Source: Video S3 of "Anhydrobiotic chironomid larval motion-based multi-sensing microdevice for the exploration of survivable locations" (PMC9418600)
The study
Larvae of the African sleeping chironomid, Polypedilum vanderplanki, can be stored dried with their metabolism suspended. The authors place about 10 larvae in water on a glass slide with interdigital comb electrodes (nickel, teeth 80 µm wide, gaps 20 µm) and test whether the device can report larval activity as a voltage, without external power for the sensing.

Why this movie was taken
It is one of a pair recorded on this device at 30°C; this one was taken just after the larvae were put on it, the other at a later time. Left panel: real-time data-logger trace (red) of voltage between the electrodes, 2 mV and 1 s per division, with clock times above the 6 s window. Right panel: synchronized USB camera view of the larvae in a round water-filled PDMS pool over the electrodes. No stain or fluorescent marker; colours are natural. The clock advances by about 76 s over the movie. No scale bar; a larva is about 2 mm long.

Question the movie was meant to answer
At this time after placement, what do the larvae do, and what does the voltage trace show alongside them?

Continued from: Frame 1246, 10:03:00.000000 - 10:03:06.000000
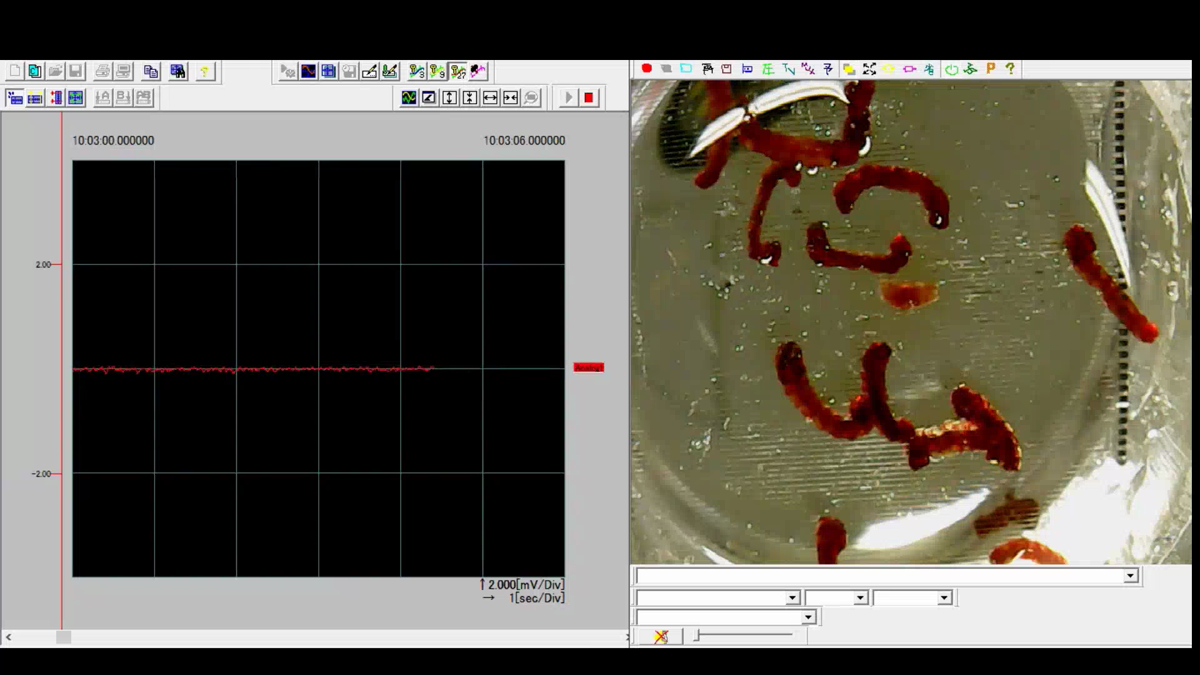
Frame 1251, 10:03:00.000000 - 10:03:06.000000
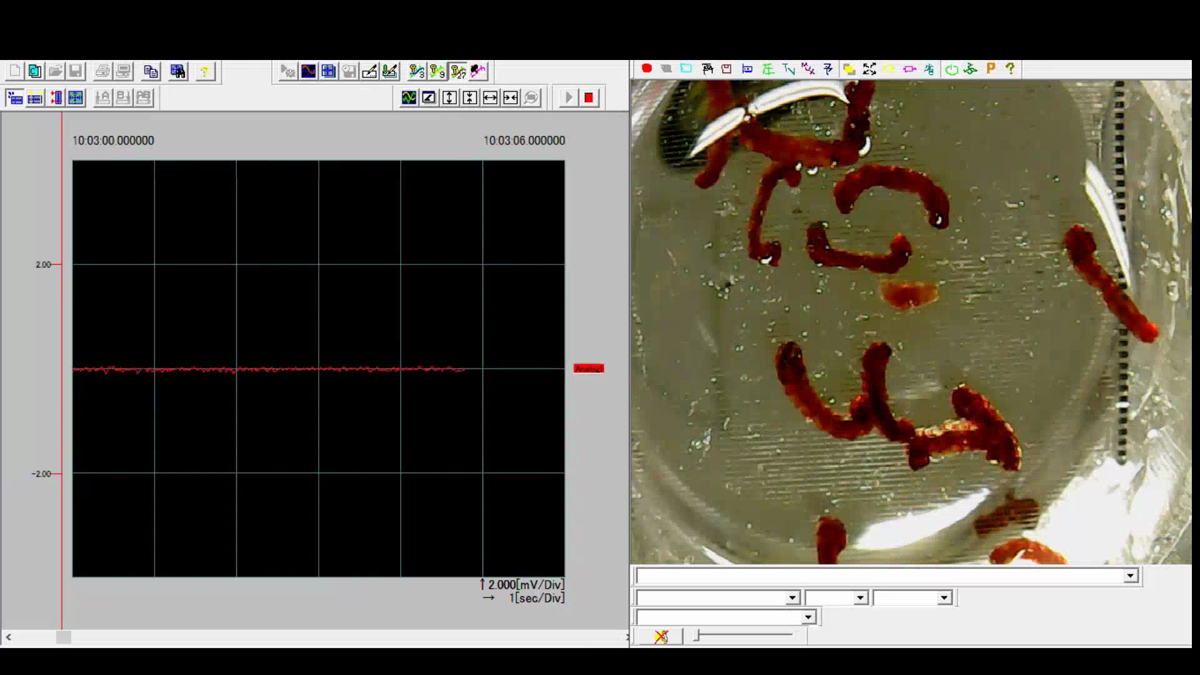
The larvae did not visibly change. About 0.4 s of new voltage has been recorded, and each body keeps its bend and its contacts with neighbours while the trace stays near zero with the same fine ripple. No larva makes even a brief twitch, but this short interval does not separate incomplete rehydration, still my preferred guess, from rest or death.

The flat baseline is what two combs of the same metal should give in still water, since each nickel surface probably builds a similar charged layer and their potentials nearly cancel. The larvae lie at different angles to the electrode teeth, so their contact need not be symmetrical. Contact that changes little could still give a flat trace once the electrode potentials have settled, so slowness of the bodies, rather than perfect symmetry, may be what keeps the baseline quiet.

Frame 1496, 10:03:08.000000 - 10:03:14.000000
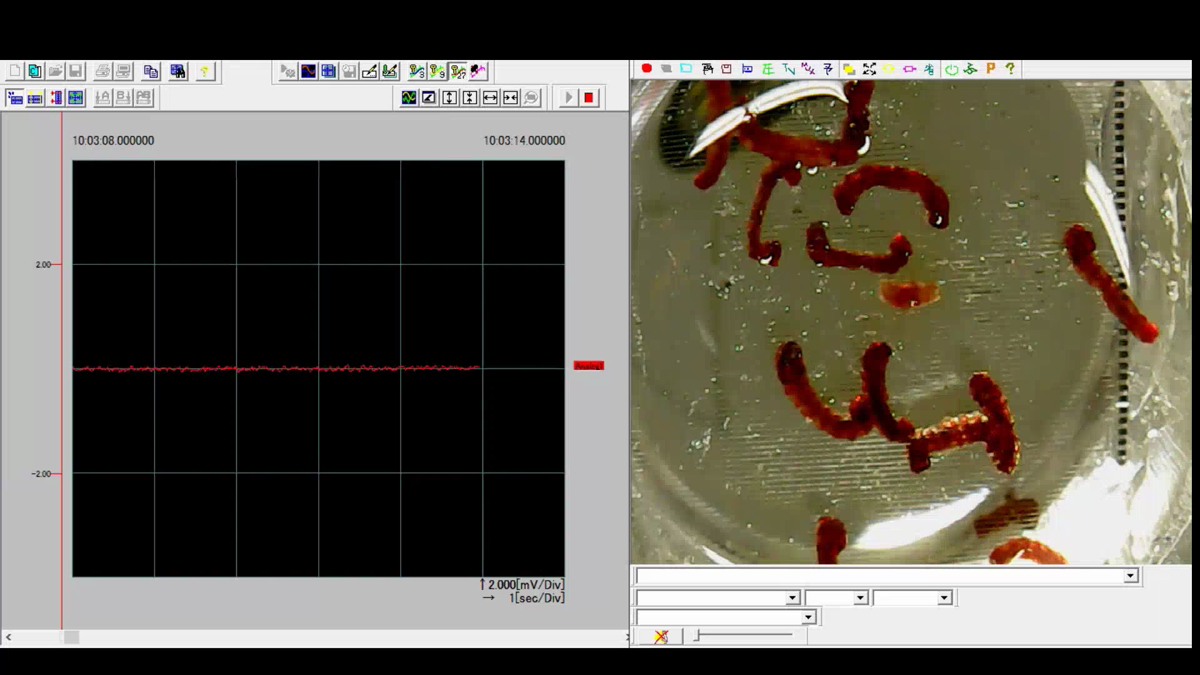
The slowly opening larva of the end pair now swings open. From about 10:03:05 to 10:03:08 its free end moves about 0.3 mm away from its neighbour and the body lies straighter, while its other end stays almost in place. This exceeds its roughly 0.2 mm of creep over the preceding 40 s, so the swing is the fast phase of an opening already under way. The end then drifts only slightly further, and the other larvae keep their bends.

The swing is single and has no return stroke, unlike the 1–2 Hz bending and stretching reported for recovered larvae of this study. It could be a weak muscle contraction in a larva beginning to recover. It could also be passive: a folded body releasing as it takes up water, or being pulled by surface tension, since the neighbour tilts and its glints change too. The long creep beforehand leans me toward passive release; repeated bending would favour muscle.

The voltage stays flat within its ripple throughout, so this displacement disturbed the electrodes too little to detect. Faster movement remains untested.

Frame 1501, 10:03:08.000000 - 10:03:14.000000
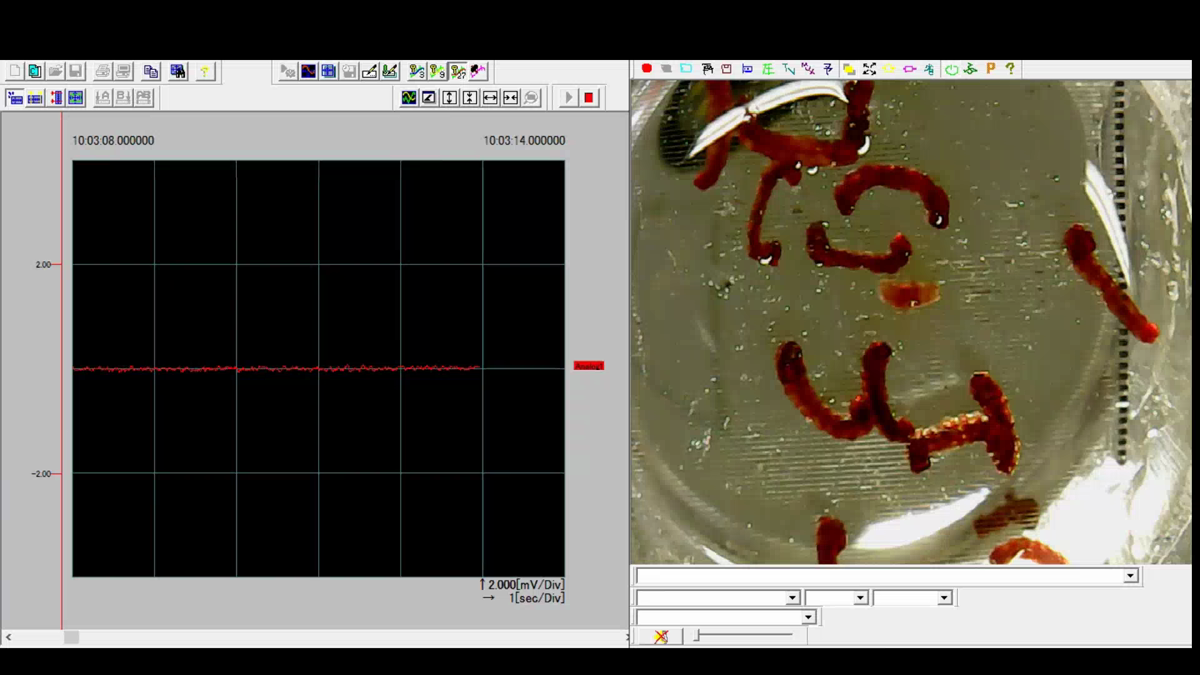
The larvae did not visibly change. The larva that swung its free end keeps its straighter posture, with no return stroke or second bend, and its neighbours hold their folds and contacts. The voltage trace ends at the same point in its window, still flat near zero, so little or no new recording time has passed. This frame therefore cannot show whether the swing was a first weak muscle contraction or a passive release of a folded body, and incomplete rehydration remains a guess for the group.

The flat trace during the swing also has a limited meaning: the moving end may have been lifted off the metal or held at the water surface, in which case it says little about how the device responds to a larva moving against the electrodes.

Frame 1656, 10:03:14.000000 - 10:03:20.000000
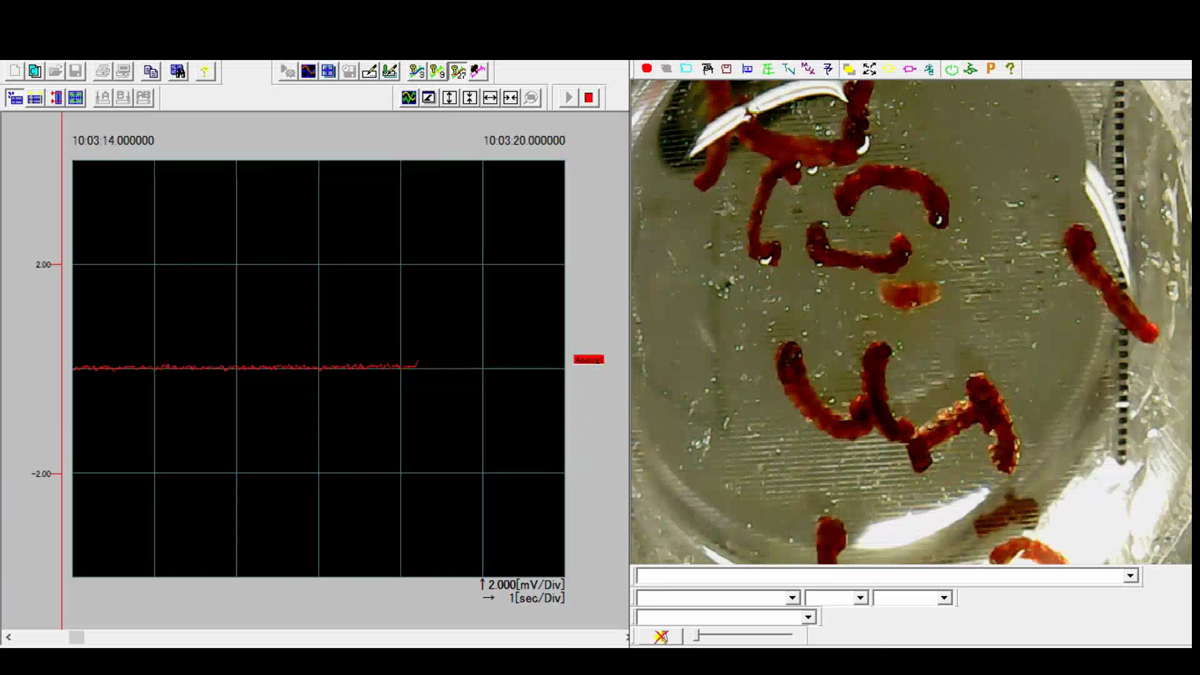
The touching pair at the end of the group shifts again. From about 10:03:13 the straightened larva's free end swings slightly further out, by about 0.1 mm over 2 s. Near 10:03:15–10:03:16 the glinting neighbour then tilts and its end slides along toward that free end; as it does so, the straightened larva bows into a shallow arc and its free end swings back by about 0.15 mm. Both then hold still for nearly 2 s, and every other larva stays folded.

A second movement in the same pair, now with a partial swing back, slightly strengthens the case for muscle, perhaps in one larva pushing the other. It is still not a repeated stroke, and the reversal coincides with the neighbour's slide, so a mechanical slip between two wetting bodies explains it too. The glints along the tilting larva also weaken, which fits it rolling or wetting further. Their contact hides which one drives the change.

The voltage shows no deflection during the shift; its mean stays within about 0.02 mV of zero. A rise of about 0.1 mV at the very end of the trace comes after the bodies have stopped, so its link to them is uncertain.

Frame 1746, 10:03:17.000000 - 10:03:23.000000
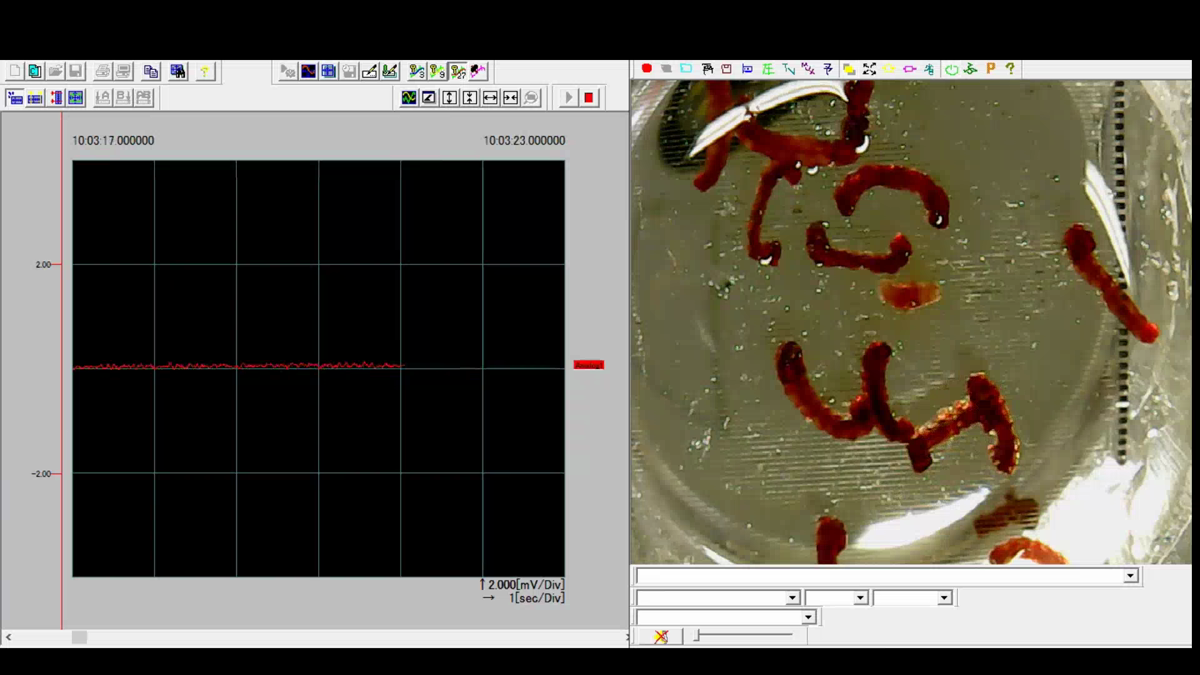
The larvae did not visibly change: over about 3 more seconds the pair that shifted holds its new posture, with no return stroke or further push, and every other larva stays folded. If muscle drove the two shifts, it produced isolated efforts rather than a sustained rhythm, as might be expected from nerve and muscle only starting to recover. A body that had passively settled into a new position would look the same.

The voltage now rides slightly above zero, by roughly 0.05 mV, with the same ripple and no spike. The sharp tip seen at the end of the earlier trace did not last, but this slight lift has, so a very small baseline drift has probably begun. It becomes clear about 2 s after the pair's second shift ends, while the pair is still, so it does not follow a movement stroke by stroke. Slow change at the nickel surface or in the instrument is the likeliest cause, although altered contact of the shifted pair with the combs cannot be excluded.

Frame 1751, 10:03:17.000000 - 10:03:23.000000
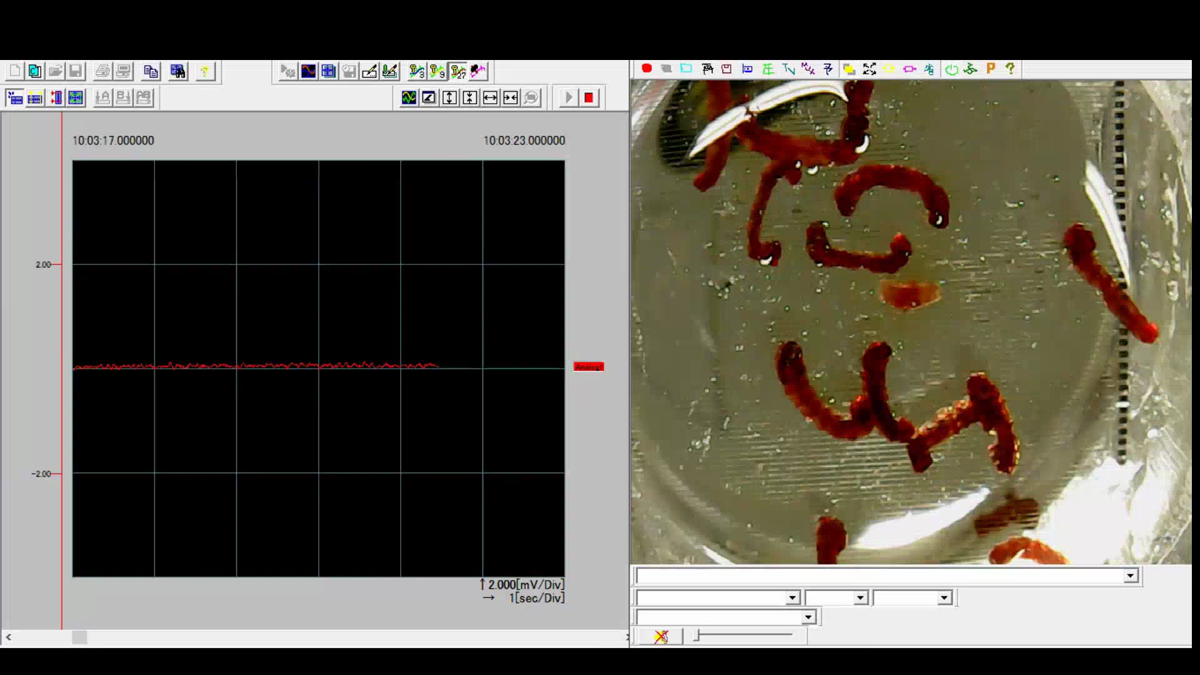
The larvae did not visibly change. About 0.4–0.5 s of new voltage has been recorded, and the pair that shifted keeps its posture while every other larva stays folded. This is too brief to show whether muscle or passive wetting drove the two shifts.

The voltage stays about 0.05 mV above zero with the same fine ripple; half a second is too short to tell whether the drift has stopped. Without accompanying movement, it is more likely to come from the nickel surface or the instrument than from larval muscle.

So far, the movie shows a group without swimming or crawling, one small quick shift in the far cluster, two shifts in one touching pair, slow creep in several other bodies, and no voltage deflection that can be credited to a larva. That fits incomplete rehydration soon after placement, but rest or death remains possible for the stillest larvae. The device's response to vigorous movement is untested here.

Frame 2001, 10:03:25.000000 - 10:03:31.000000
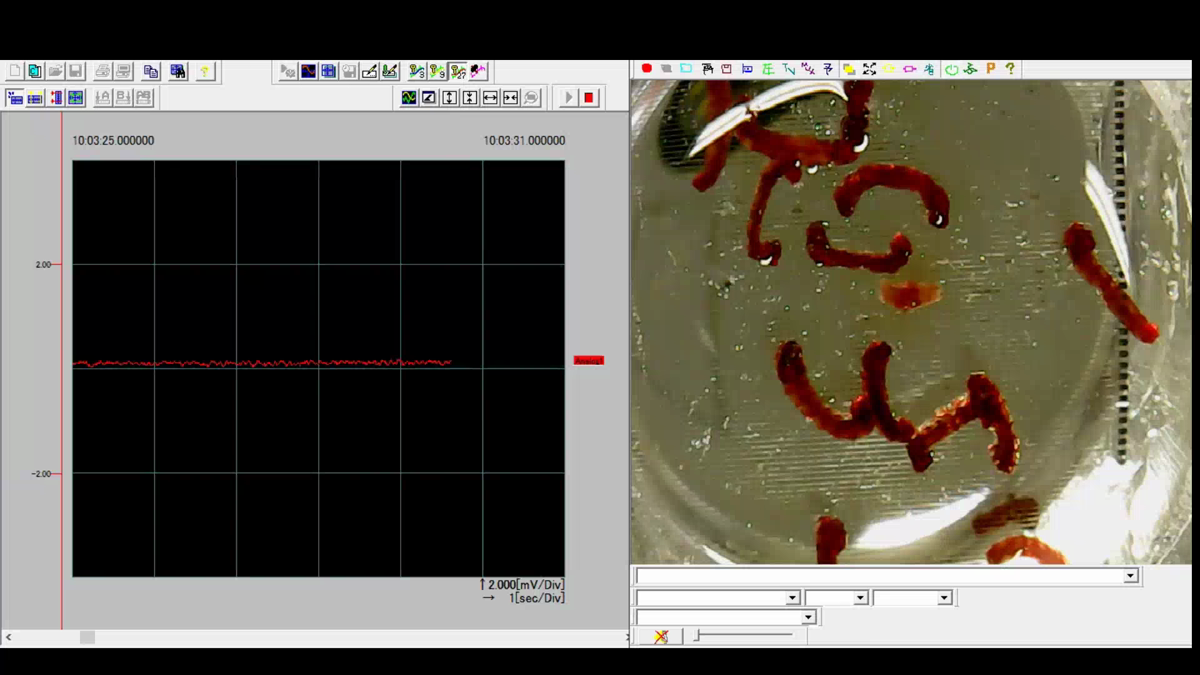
The larvae make no stroke for about 8 more seconds. The touching pair that shifted twice holds its posture, while the larva partly hidden at the pool's rim makes a second tiny jolt, of about 0.02 mm, near 10:03:28–10:03:30. No repeated bending has followed the pair's shifts, so the case for muscle has not strengthened; weak contraction in a recovering larva and passive settling as a body wets both remain open. The tint beside the small central body keeps deepening, so soluble material is probably still spreading into the water.

The voltage rises slightly over about 2 s, near 10:03:21–10:03:23, from roughly 0.05 to 0.1 mV above zero, then stays close to that level with the same fine ripple. The rise comes before the rim larva's jolt and while the pair is still, so it does not report either movement. Slow charge rearrangement on the nickel or instrument drift is probably responsible, though salts leaking unevenly from rehydrating bodies, or a gradual change in contact beneath them, could also unbalance the combs.

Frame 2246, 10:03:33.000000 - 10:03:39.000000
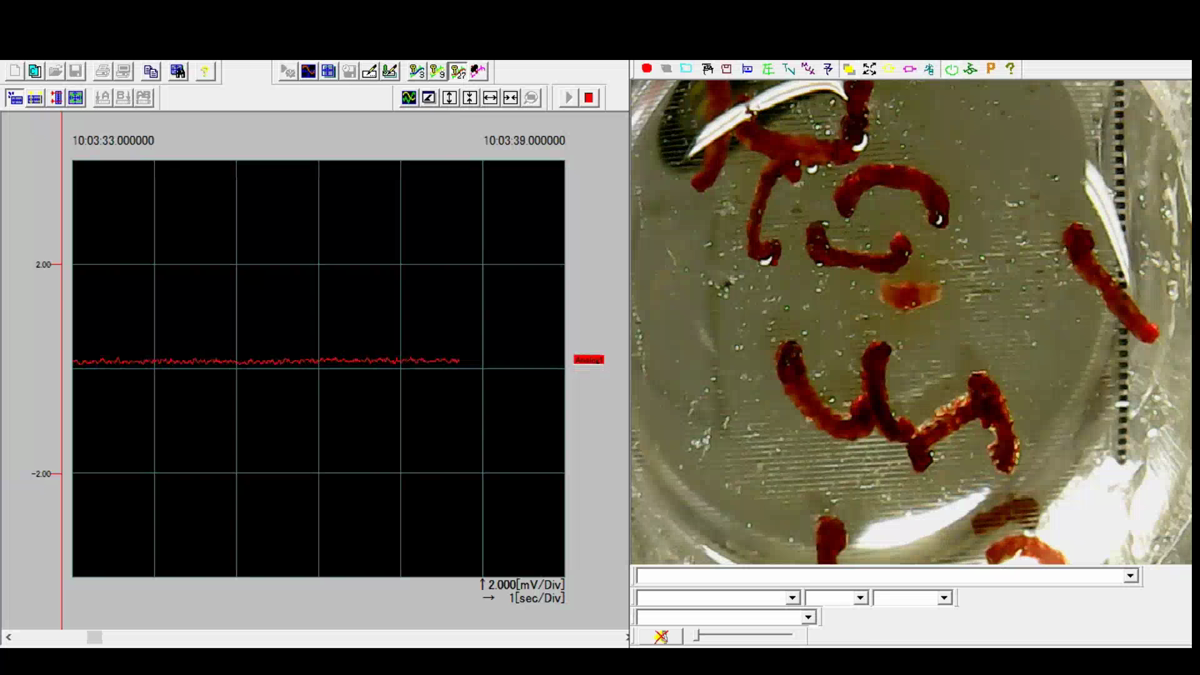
The larvae stay inactive for about 8 more seconds. The touching pair holds the posture left by its second shift, and every other larva keeps its fold, so no repeated bending has come to favour muscle over passive settling.

The voltage creeps up from roughly 0.1 to 0.15 mV above zero, with the same fine ripple and no spike. My statement that it had levelled off was premature: this looks like one slow drift spread over many seconds. Nerve and muscle signals would be expected to rise and fall far faster, and no body moves during the climb, so slow change at the nickel–water surface or in the instrument is more likely. Uneven salt leakage from wetting bodies remains possible.

Over about 75 s, then, the larvae are nearly immobile and the device reports no movement-linked voltage. This fits rehydration still incomplete soon after placement, but only later recovery could rule out death.

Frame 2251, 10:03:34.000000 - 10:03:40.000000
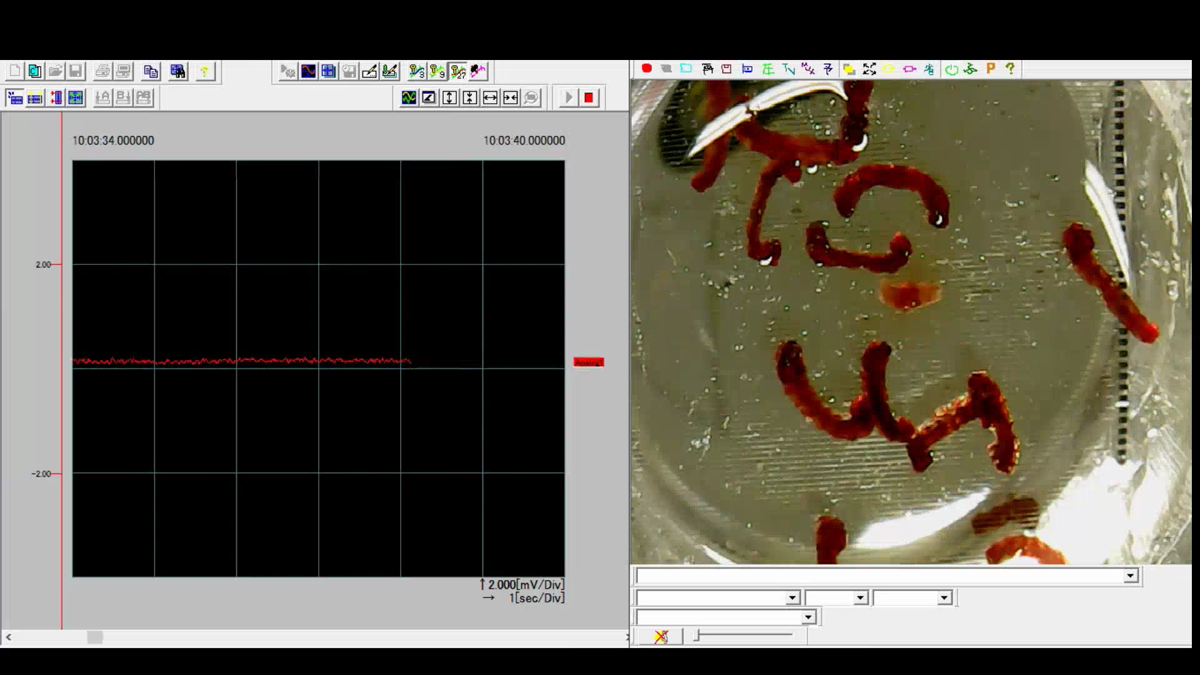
The larvae did not visibly change. About 0.4 s of new voltage has been recorded, and every larva keeps its fold, including the touching pair that shifted twice, with no twitch or stroke. The voltage holds about 0.15 mV above zero with the same fine ripple; the small dip at its end is ripple-sized. This interval is too short to show whether the slow drift has stopped.

My argument that nerve and muscle signals are too fast to explain the drift was too broad: it covers spikes and twitches, but membranes regaining ion gradients during rehydration could produce slow potentials. Change at the nickel surface or in the instrument still seems likelier.

The movie thus ends with a nearly immobile group and no movement-linked voltage. That is what larvae still too dry for nerve and muscle to work would probably show, but this recording alone cannot establish that they are alive or test the device against vigorous movement.

